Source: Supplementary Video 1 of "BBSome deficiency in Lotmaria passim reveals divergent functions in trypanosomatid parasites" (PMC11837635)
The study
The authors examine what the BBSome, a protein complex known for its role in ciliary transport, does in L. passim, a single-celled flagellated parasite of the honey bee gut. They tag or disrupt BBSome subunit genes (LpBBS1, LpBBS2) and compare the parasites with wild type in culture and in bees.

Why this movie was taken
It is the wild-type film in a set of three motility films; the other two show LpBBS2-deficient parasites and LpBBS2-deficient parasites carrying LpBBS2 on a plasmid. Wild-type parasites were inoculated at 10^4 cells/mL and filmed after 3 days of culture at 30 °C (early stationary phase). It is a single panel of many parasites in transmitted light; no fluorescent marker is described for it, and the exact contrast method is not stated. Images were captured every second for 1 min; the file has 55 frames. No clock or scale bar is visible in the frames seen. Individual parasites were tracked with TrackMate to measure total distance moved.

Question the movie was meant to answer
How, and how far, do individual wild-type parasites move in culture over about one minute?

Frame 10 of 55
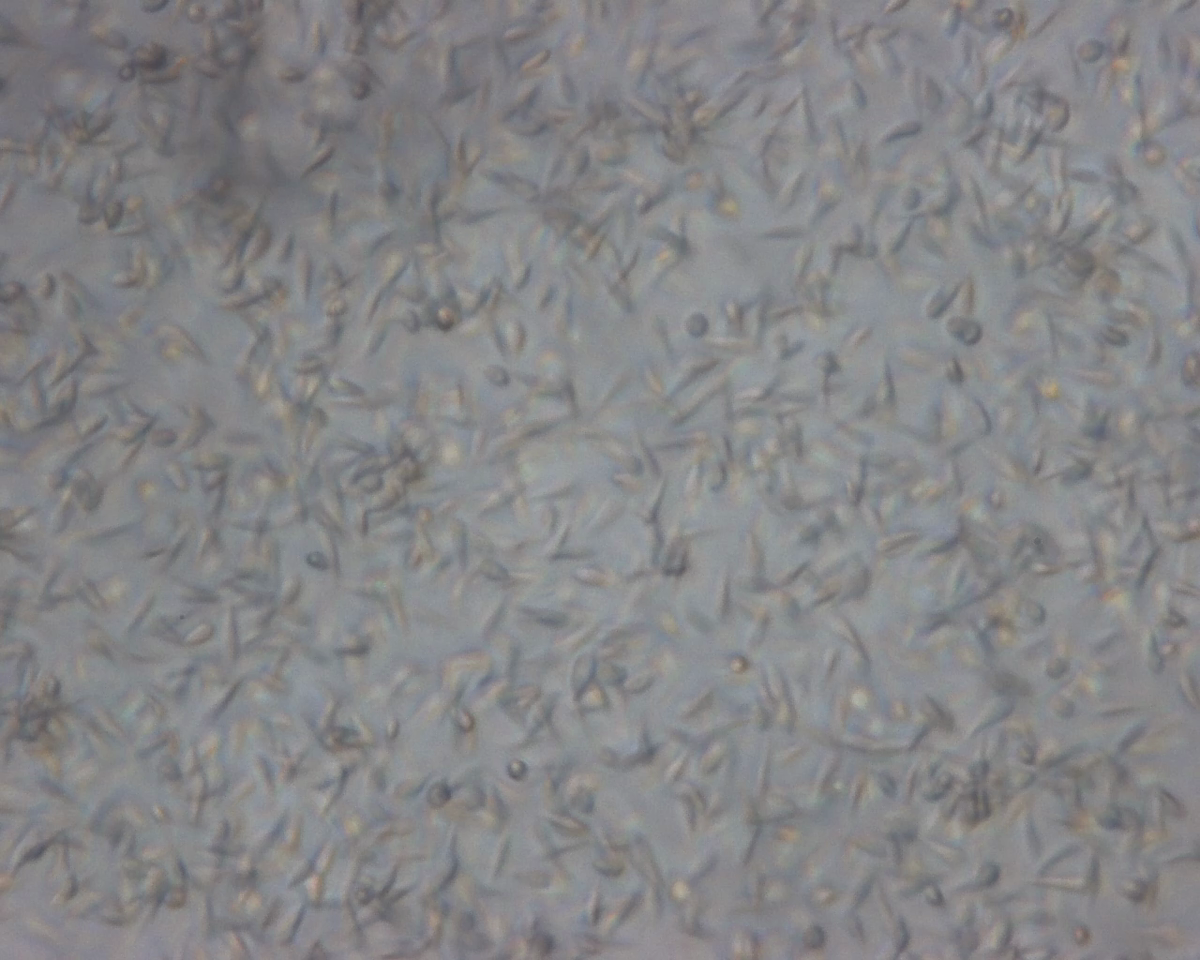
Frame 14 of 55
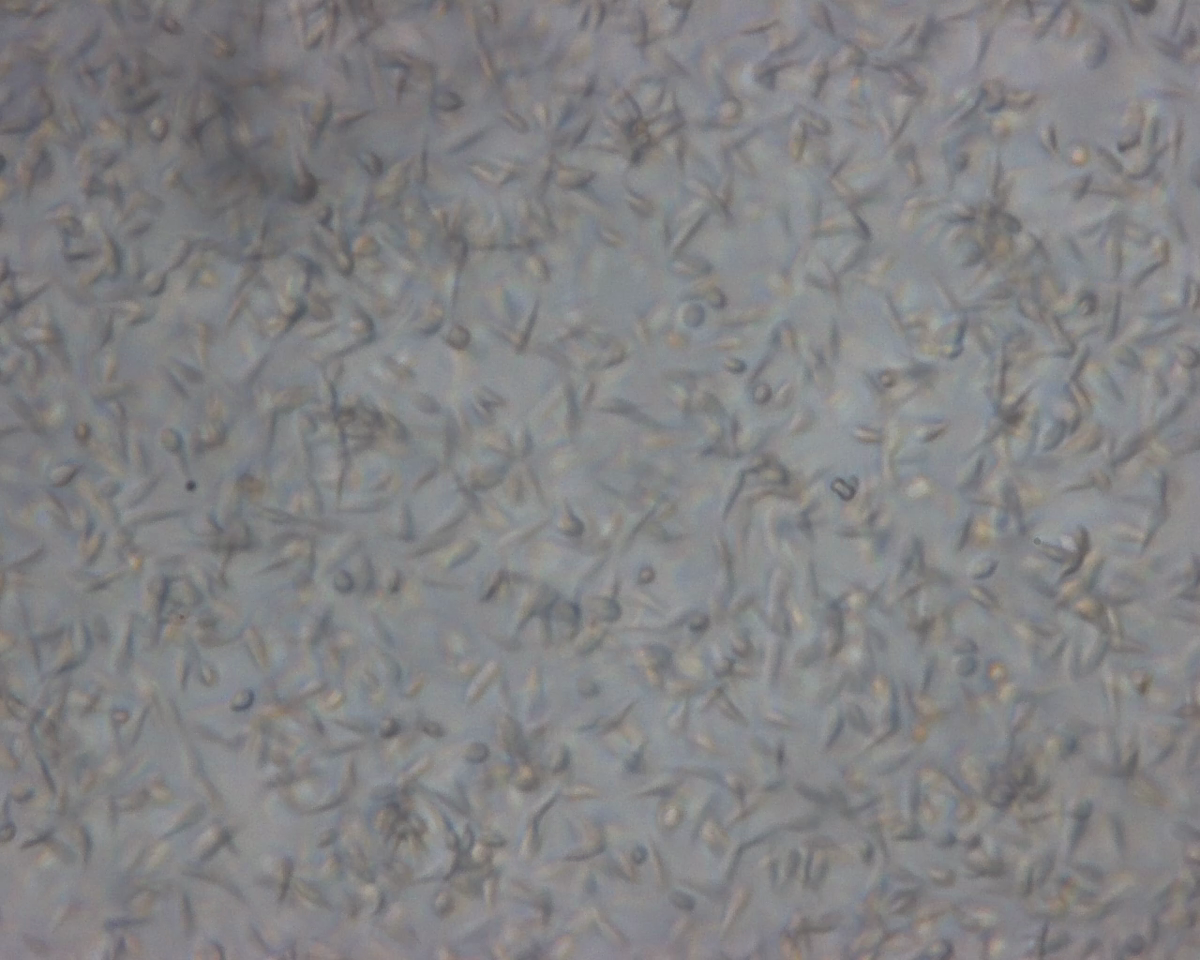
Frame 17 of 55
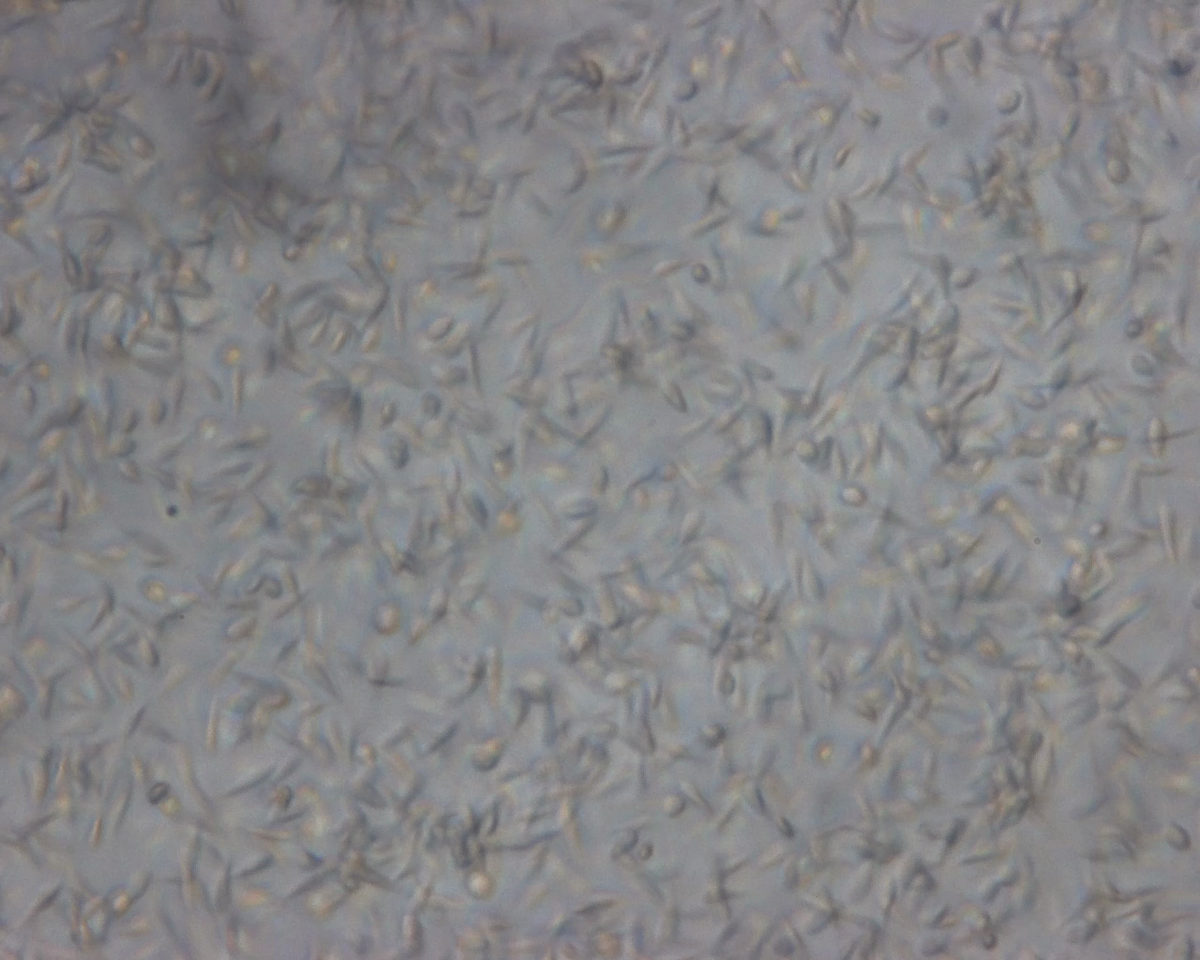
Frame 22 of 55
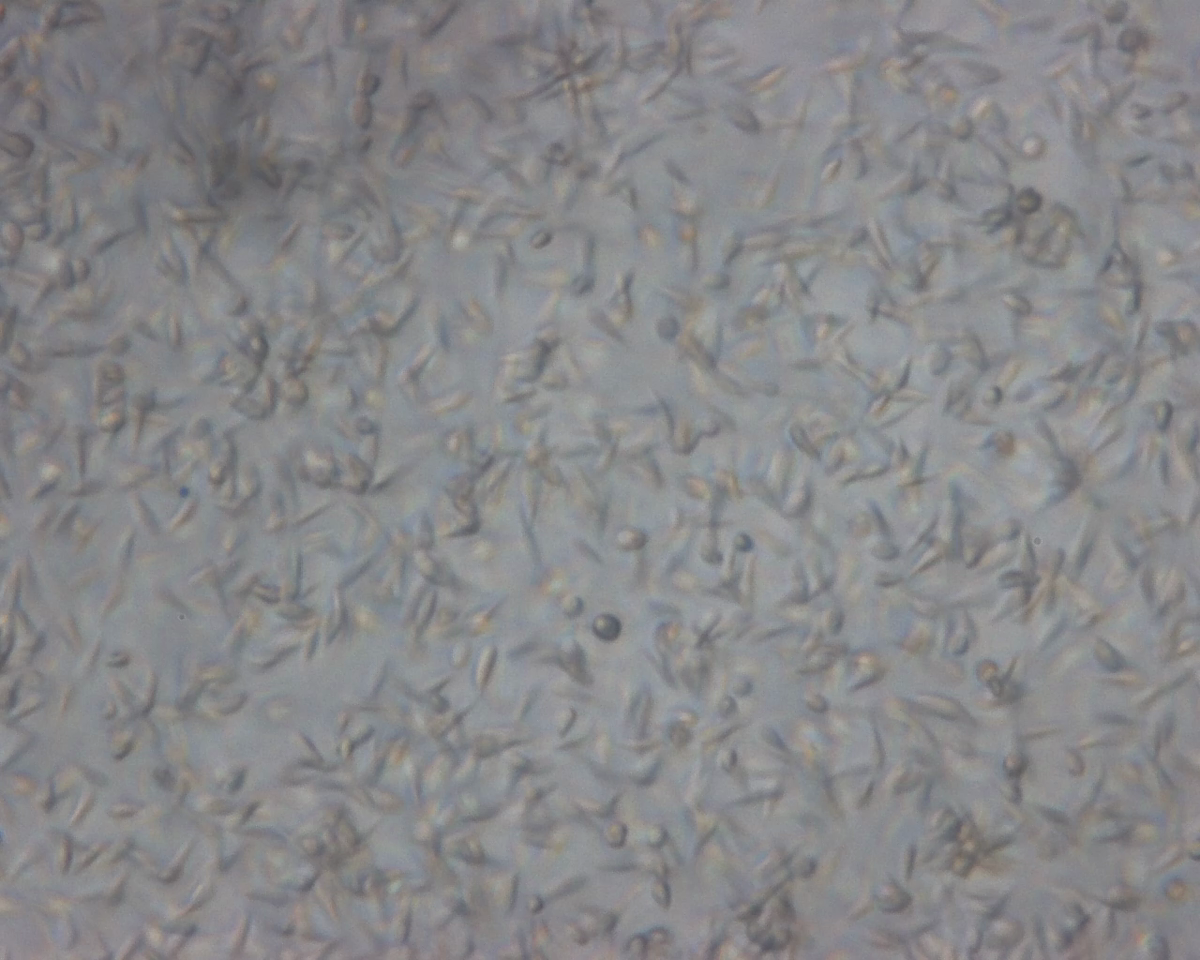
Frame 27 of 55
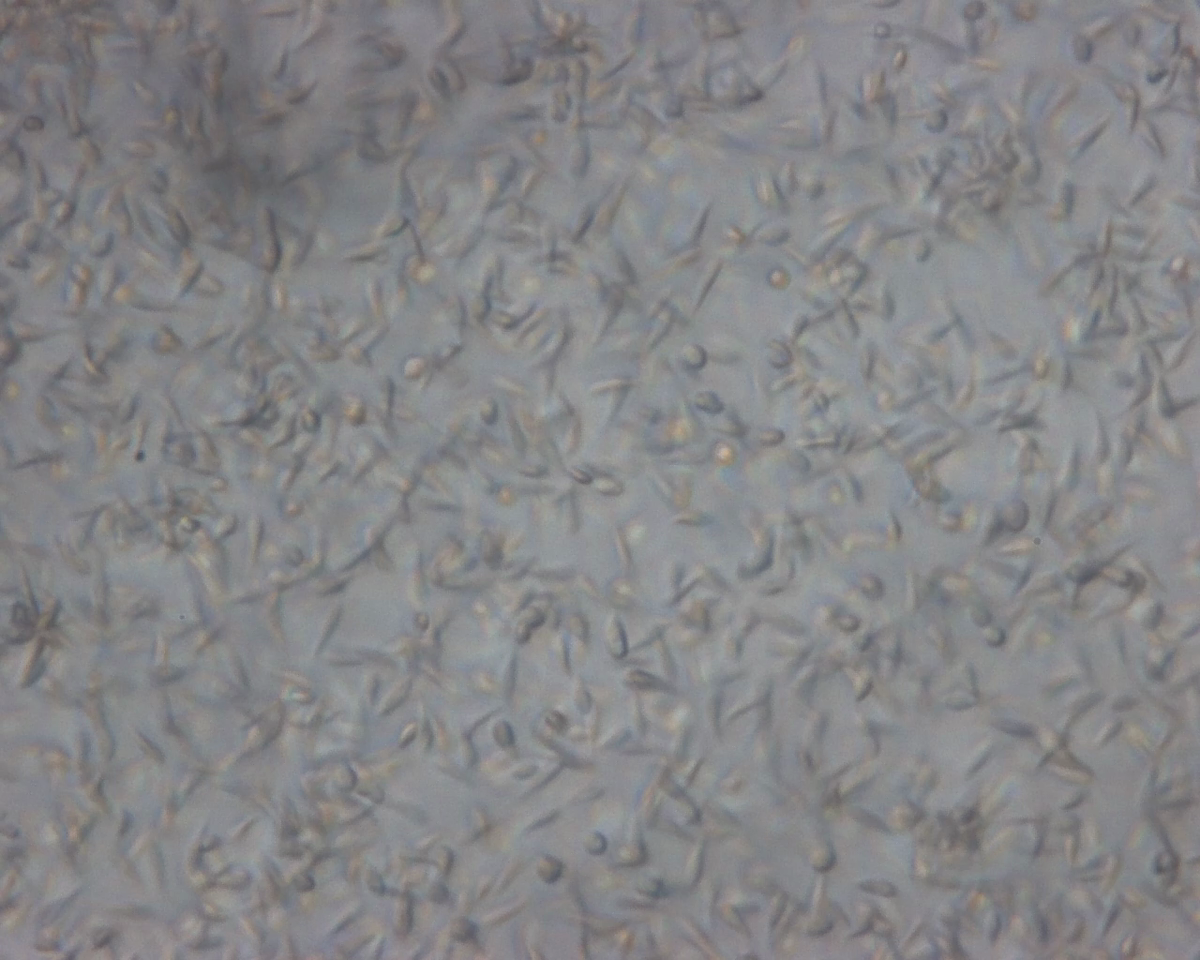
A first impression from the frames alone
Rosette-like groups with bodies radiating outward, already present in early stationary culture. Some groups outlast the swimmers passing them, and slender bodies radiate from a dense core on and off. The notes cite L. passim rosettes, with flagella directed to the centre, from late stationary culture; these may be an earlier stage. If the bodies point outward and the flagella inward, joining would be by the flagellum or its tip, the compartment whose membrane the BBSome helps sort. A change in grouping could then be a BBSome phenotype separate from swimming. The junctions are not resolved here.

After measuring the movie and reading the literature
Bee gut parasites already gather in rosette-like clumps
In one three-day culture film, some honey bee gut parasites stay together in moving star-shaped clumps with slender bodies pointing outward, which fits rosettes already described for this species; persistent clumps are also seen in the one film of parasites lacking BBS2.

Contact between cells and the position of flagella could not be tested: there is no focal stack and no marker. What can be said is that the groups are there. In the wild-type film most parasites have moved on by the next frame (lag-1 correlation 0.036), yet an upper-right group holds through frames 22-30 with slender bodies sticking out of a dense core, and a lower-right one in about frames 48-55. Another holds in frames 9-15. Shuffling frame order keeps crowding but removes persistence: 33 persistent detections fell to a mean of 1.6. In masked scoring, 8 of 8 top wild-type persistent spots were clusters and 6 of 8 radiated, against 1 of 8 and 0 of 8 transient spots. Three of the six may be one group seen at different times. I was the only scorer, and mutant cell shape betrays genotype.

Some measurements did not help. A radial-orientation score found as many tangential as radial spots, automatic tracks ran no longer than the longest shuffled ones, and the detector ranked the clearest upper-right group outside its top ten.

The best reading is the ordinary rosette of this species. Bodies taper outward, and the paper's pictures put the flagellum at the broad end, so flagella probably face inward; that is inferred. It agrees with print: L. passim at 96 h makes rosettes with flagella toward the centre (PMC10939215), and rosettes are reported in log phase (PMC10957890). So 72 h groups need not be a new earlier stage.

A BBSome role is untested. It is plausible, because cells without two flagellar calcium-binding proteins lose rosettes and LpBBS2 loss weakens flagellar enrichment of one sorting signal. But grouping is not lost in the single LpBBS2-deficient film: 8 of 8 top spots were clumps, only 2 radiating. The rescued film gave 4 of 8, 2 radiating. Slow, round mutant cells may simply linger together, so neither a defect nor a normal result follows.

The source paper does not mention grouping in the text or figures viewed. This is known biology visible in a film made for another purpose. What remains open is whether mutant clumps are flagellum-joined rosettes; high-magnification live imaging with a flagellar marker in all three lines at 72 and 96 h would settle it.

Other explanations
1. Chance overlap at different depths, about 0.07. Against: 33 detections vs 1.6 shuffled; 1/8 transient spots clustered. For: high density, no z-stack, unspecific radial score.
2. Cells held by secreted polymer, debris or dying round cells rather than by flagella, about 0.15 (can coexist with a rosette-like look). For: log-phase L. passim secretes fibres, and some groups contain rounded cells. Against: outward slender bodies in 6/8 spots.
3. Unseparated dividing cells, under 0.05. Against: many members; division gives pairs. Nuclei not seen.
4. Fixed dirt or shadow: unlikely, as the per-pixel median was removed and groups shift and change shape. One of the 8 wild-type spots (frame 12, x 148, y 104; scored clump, not radiating) lies by the fixed dark smudge present in all three films and is the least safe.
5. Grouping lost without LpBBS2: counted against, 8/8 mutant persistent spots were clumps. A change of form (2/8 vs 6/8 radiating) is possible but untestable here: mutant cells look rounder and slower (lag-1 r 0.195 vs 0.036), and the rescued film also gave only 2/8.

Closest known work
Nearest: PMC10939215 (passages opened; reference 43 of the source paper): wild-type L. passim at 96 h form rosettes with flagella toward the centre; LpFCaBP1/2 nulls do not, and either gene restores them. Same structure, one day later, different gene. I read the text of its Fig. 7G, not the image.
PMC10957890 (passages opened): log-phase L. passim "eventually arranged in rosettes". Same species and structure in an earlier growth phase; another strain, no live tracking.
PMC3086735 (Leishmania rosettes): could not be opened; known only as a reference in PMC10939215.
PMC13142150, PMC6497781: word searches found no rosettes.
Searches on BBSome and rosettes found no paper. Left as new: only a live view of known groups at 72 h, and persistent clumps in one LpBBS2-deficient film.

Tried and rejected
Radial-orientation score: persistent radial spots exceeded the shuffle in wild type (75 vs 49.7) but tangential ones were as many or more in all films (89 vs 75; 556 vs 194; 87 vs 87), so it does not identify rosettes. Greedy linking of dark peaks: near its null at threshold 1.5 and no longer than the longest null track at 2.0 in wild type, so no lifetimes are claimed. Persistent-peak counts by genotype (33, 91, 20): rejected as a phenotype, as slower mutant cells persist on their own and imaging differs.

